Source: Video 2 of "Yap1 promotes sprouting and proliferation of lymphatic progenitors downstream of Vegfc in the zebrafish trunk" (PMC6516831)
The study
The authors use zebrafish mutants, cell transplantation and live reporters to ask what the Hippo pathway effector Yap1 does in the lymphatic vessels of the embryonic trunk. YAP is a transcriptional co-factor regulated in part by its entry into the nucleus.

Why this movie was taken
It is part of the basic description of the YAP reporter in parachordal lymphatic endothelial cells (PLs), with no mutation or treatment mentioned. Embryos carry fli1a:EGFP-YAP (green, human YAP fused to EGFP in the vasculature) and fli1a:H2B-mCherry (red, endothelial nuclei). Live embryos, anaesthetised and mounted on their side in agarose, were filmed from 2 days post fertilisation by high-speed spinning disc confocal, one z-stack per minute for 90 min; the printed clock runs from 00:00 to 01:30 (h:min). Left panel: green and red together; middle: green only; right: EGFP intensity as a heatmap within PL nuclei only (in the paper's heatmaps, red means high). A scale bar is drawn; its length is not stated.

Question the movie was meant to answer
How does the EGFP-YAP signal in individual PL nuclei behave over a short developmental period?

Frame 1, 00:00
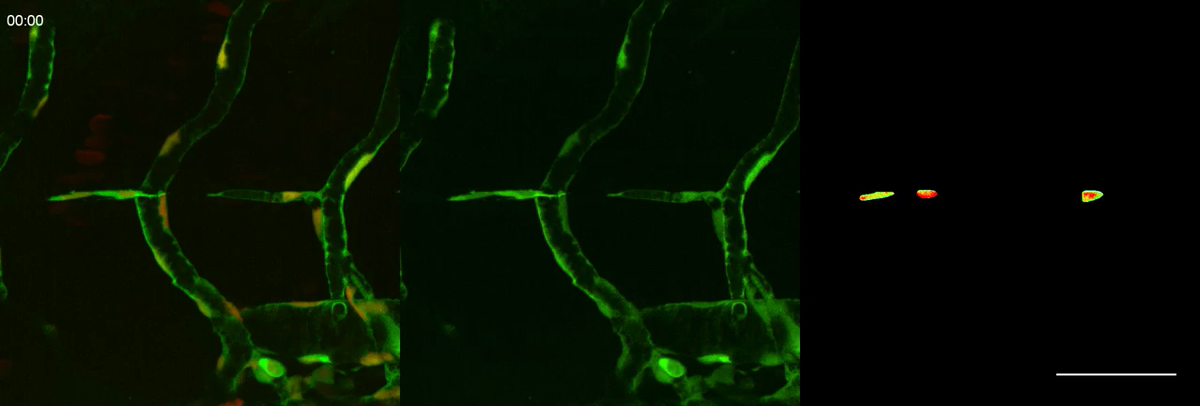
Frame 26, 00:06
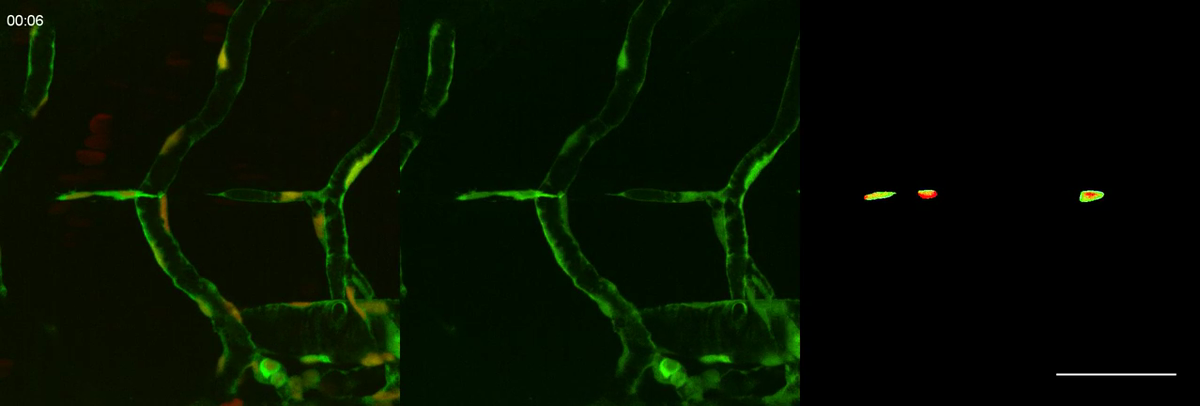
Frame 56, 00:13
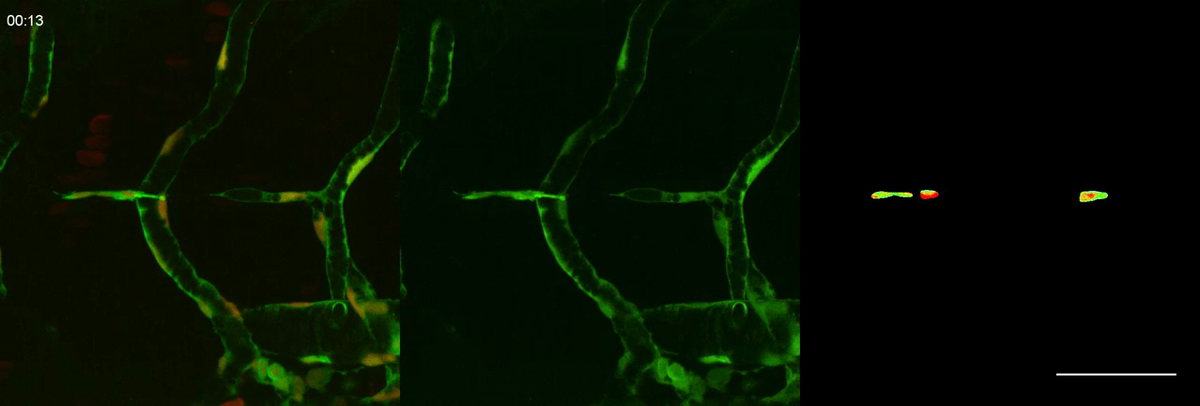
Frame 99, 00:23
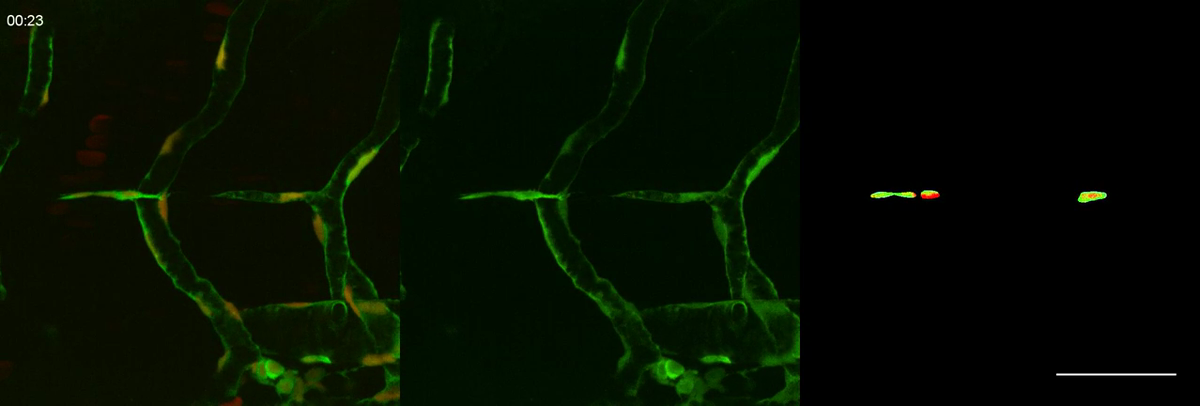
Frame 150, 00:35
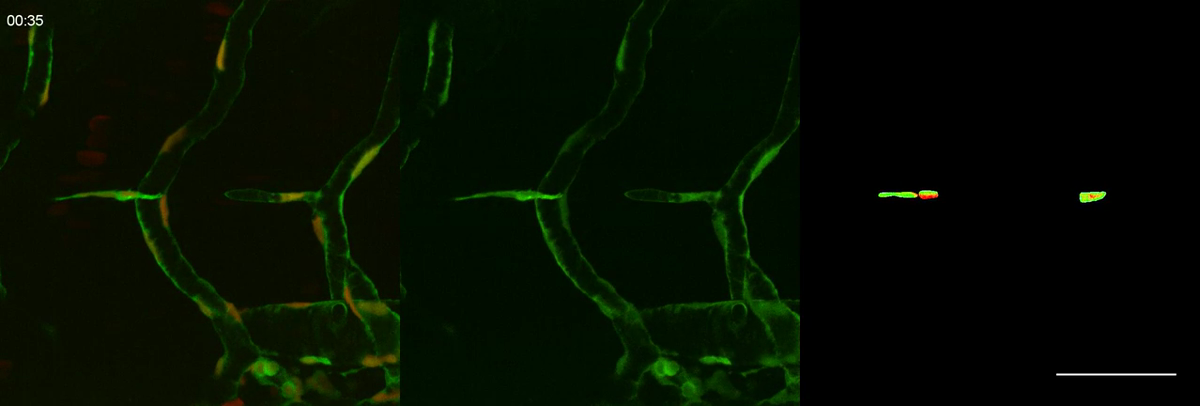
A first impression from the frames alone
The clear compartment in one PL process repeatedly fills, breaks into pockets and refills, about every 20 minutes. Seen: a clear space bounded by a thin EGFP-YAP rim fills the process, is crossed by partitions, becomes a row of small pockets, then reopens. The main space is divided at about 00:20, 00:42, 01:02 and 01:20, and another refilling has begun at 01:30, while the tip changes position only modestly. Known: endothelial cells can form large dynamic vacuoles that fuse and shrink. The background describes no repeated cycle in a migrating PL. Inference: this may be a vacuole or lumen-like space that gathers fluid until cortical tension or membrane folding breaks it up. It could serve volume control, early lymphatic lumen formation or pushing along the myoseptum. It could also be a stress response to one z-stack per minute. Only one cell shows it here.

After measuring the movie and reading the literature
A lymphatic cell's hollow arm repeatedly refills
In one early lymphatic cell of a live zebrafish embryo, a clear space filling the cell's long arm broke up into small pockets four times in 90 minutes and re-opened between break-ups, at intervals of about 17 to 24 minutes.

The decisive tests are missing: there are no raw z-stacks, tracer, fast membrane imaging or low-light repeat, and no other movie is fast enough to test the rhythm. What follows concerns one cell.

Parachordal lymphatic cells (PLs) sit along the horizontal myoseptum before building the trunk lymphatics. One of the three marked PLs carries in its long process a clear space bounded by a thin EGFP-YAP rim. The first reader's description is confirmed for this cell. The 390 frames hold 91 acquisitions; they show four break-ups into pockets, three complete re-openings and a fourth beginning.

Interior brightness relative to the cell's own body peaks at 25, 49, 68 and 85 min. A 21-min spectral peak exceeds most red-noise surrogates (p = 0.007), but the intervals shorten from 24 to 17 min, and four cycles chosen after viewing cannot establish a clock. The process is wider when clear and narrower when partitioned (r = -0.79), though the last swing is only about a pixel. Re-opening begins near the tip and advances toward the nucleus in 3 of 3 cases, about 4 px/min; the bright band itself moves clearly in only two.

The left-hand PL structure remains solid and does not follow the cycle (r = 0.06). Against my reading, an intersegmental-vessel ratio meant as a control correlates with the cycle (r = 0.46), projected area does not cycle (r = -0.04), and whole-cell green is not conserved (r = +0.55, all). A small shared focus or movement component is therefore possible, and fluid may be redistributed among pockets rather than expelled.

Video 1 supports the compartment, not the rhythm. In a line without EGFP-YAP, imaged about every 18 min, one PL of three sprouts viewed has a bulging, membrane-rimmed, GFP-poor space that opens, fragments, re-forms and is lost. Videos 3 and 4 show nothing similar but are slow or insensitive.

I favour a large vacuole or nascent lumen pocket. Fluid content, contraction and function are inference. Shrinking fillings and heavy bleaching leave light stress as a serious candidate for driving the cycle.

The source paper uses this movie for nuclear YAP stability and plots only nuclei. The nearest paper opened describes transient luminal pockets in rasip1 mutant blood-vessel sprouts; giant vacuoles have similar lifetimes. What remains new is repeated break-up and tip-side re-opening in one unmutated lymphatic progenitor. Many PLs should be filmed at low dose every 10-20 s with membrane, cytosol and tracer labels.

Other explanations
The percentages overlap because several could act together.
1. Twisting or leaving the projected depth (about 12%). For: raw stacks are unavailable, whole-cell green varies with the cycle, and the ISV ratio correlates at r = 0.46, so a shared small focus or movement component is not excluded. Against: internal partitions, width in antiphase, the same re-opening direction 3 of 3 times, and a steady left-hand PL.
2. Light stress driving the rhythm (about 30%). For: heavy bleaching (reference falls to 0.39 by 90 min), shrinking fillings and shortening intervals. Against: a compartment comes and goes in Video 1 at about 18 min per stack and the left-hand PL is quiet. The rhythm itself was never imaged at low dose.
3. EGFP-YAP over-expression: unlikely for the compartment, as Video 1 lacks the transgene; open for the rhythm.
4. Pressure from a connected blood vessel lumen (about 10%). For: the r = 0.46 correlation. Against: solid cell body and nucleus lie between, and re-opening begins at the far end.
5. Macropinosome-like uptake and fission (about 20%, a form of the vacuole reading): fits tip-side re-opening and fragmentation; no tracer evidence.

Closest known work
Nearest: PMC8380458 (opened, passages). Zebrafish rasip1 mutants form transient intracellular luminal pockets in blood-vessel sprouts. Same: discontinuous pockets in zebrafish trunk endothelium. Different: mutant, blood vessels, no repeated cycle in the passages read. Left as new: repeated break-up and re-opening, from the tip side, in a lymphatic progenitor with no mutation, in one cell.
PMC9944300 (opened, passages): Schlemm's canal giant vacuoles modelled as inverse blebs; form in about 15 min, last tens of minutes, shrink in minutes, with coarsening between vacuoles. Same: timescale and possible mechanics. Different: imposed pressure, no repeated cycle in a migrating cell.
PMC10110397 (opened, passages): kugeln, transient cytoplasm-free outward endothelial cysts, said to occur only on cerebral vessels.
PMC11841990 (opened, passages): aquaporin-mediated water inflow enlarges zebrafish tip cells; no cycling clear compartment in the passages read.
PMC11542918 (not opened; abstract): giant unilocular vacuole by a macropinocytosis-like process.
Ten searches found no such cycle in a PL; they match titles and abstracts of open papers only, so a description inside a paper's figures or movies could be missed.

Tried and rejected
Fixed-threshold width and interior measures failed after about 45 min because of bleaching; replaced by bleach-corrected and body-normalised ones. Longest-clear-run and partition-count measures gave weak autocorrelation (0.1-0.2). A travelling collapse toward the tip, claimed in my first draft, is withdrawn because the tracked edge jumps. A volume-emptying account is weakened: projected area does not cycle. The ISV ratio is not a clean control (r = 0.46). Period testing in Videos 1 and 3 was dropped because 18-22 min sampling would alias a 20-min cycle (checks clock readings and). The first crop missed the process.

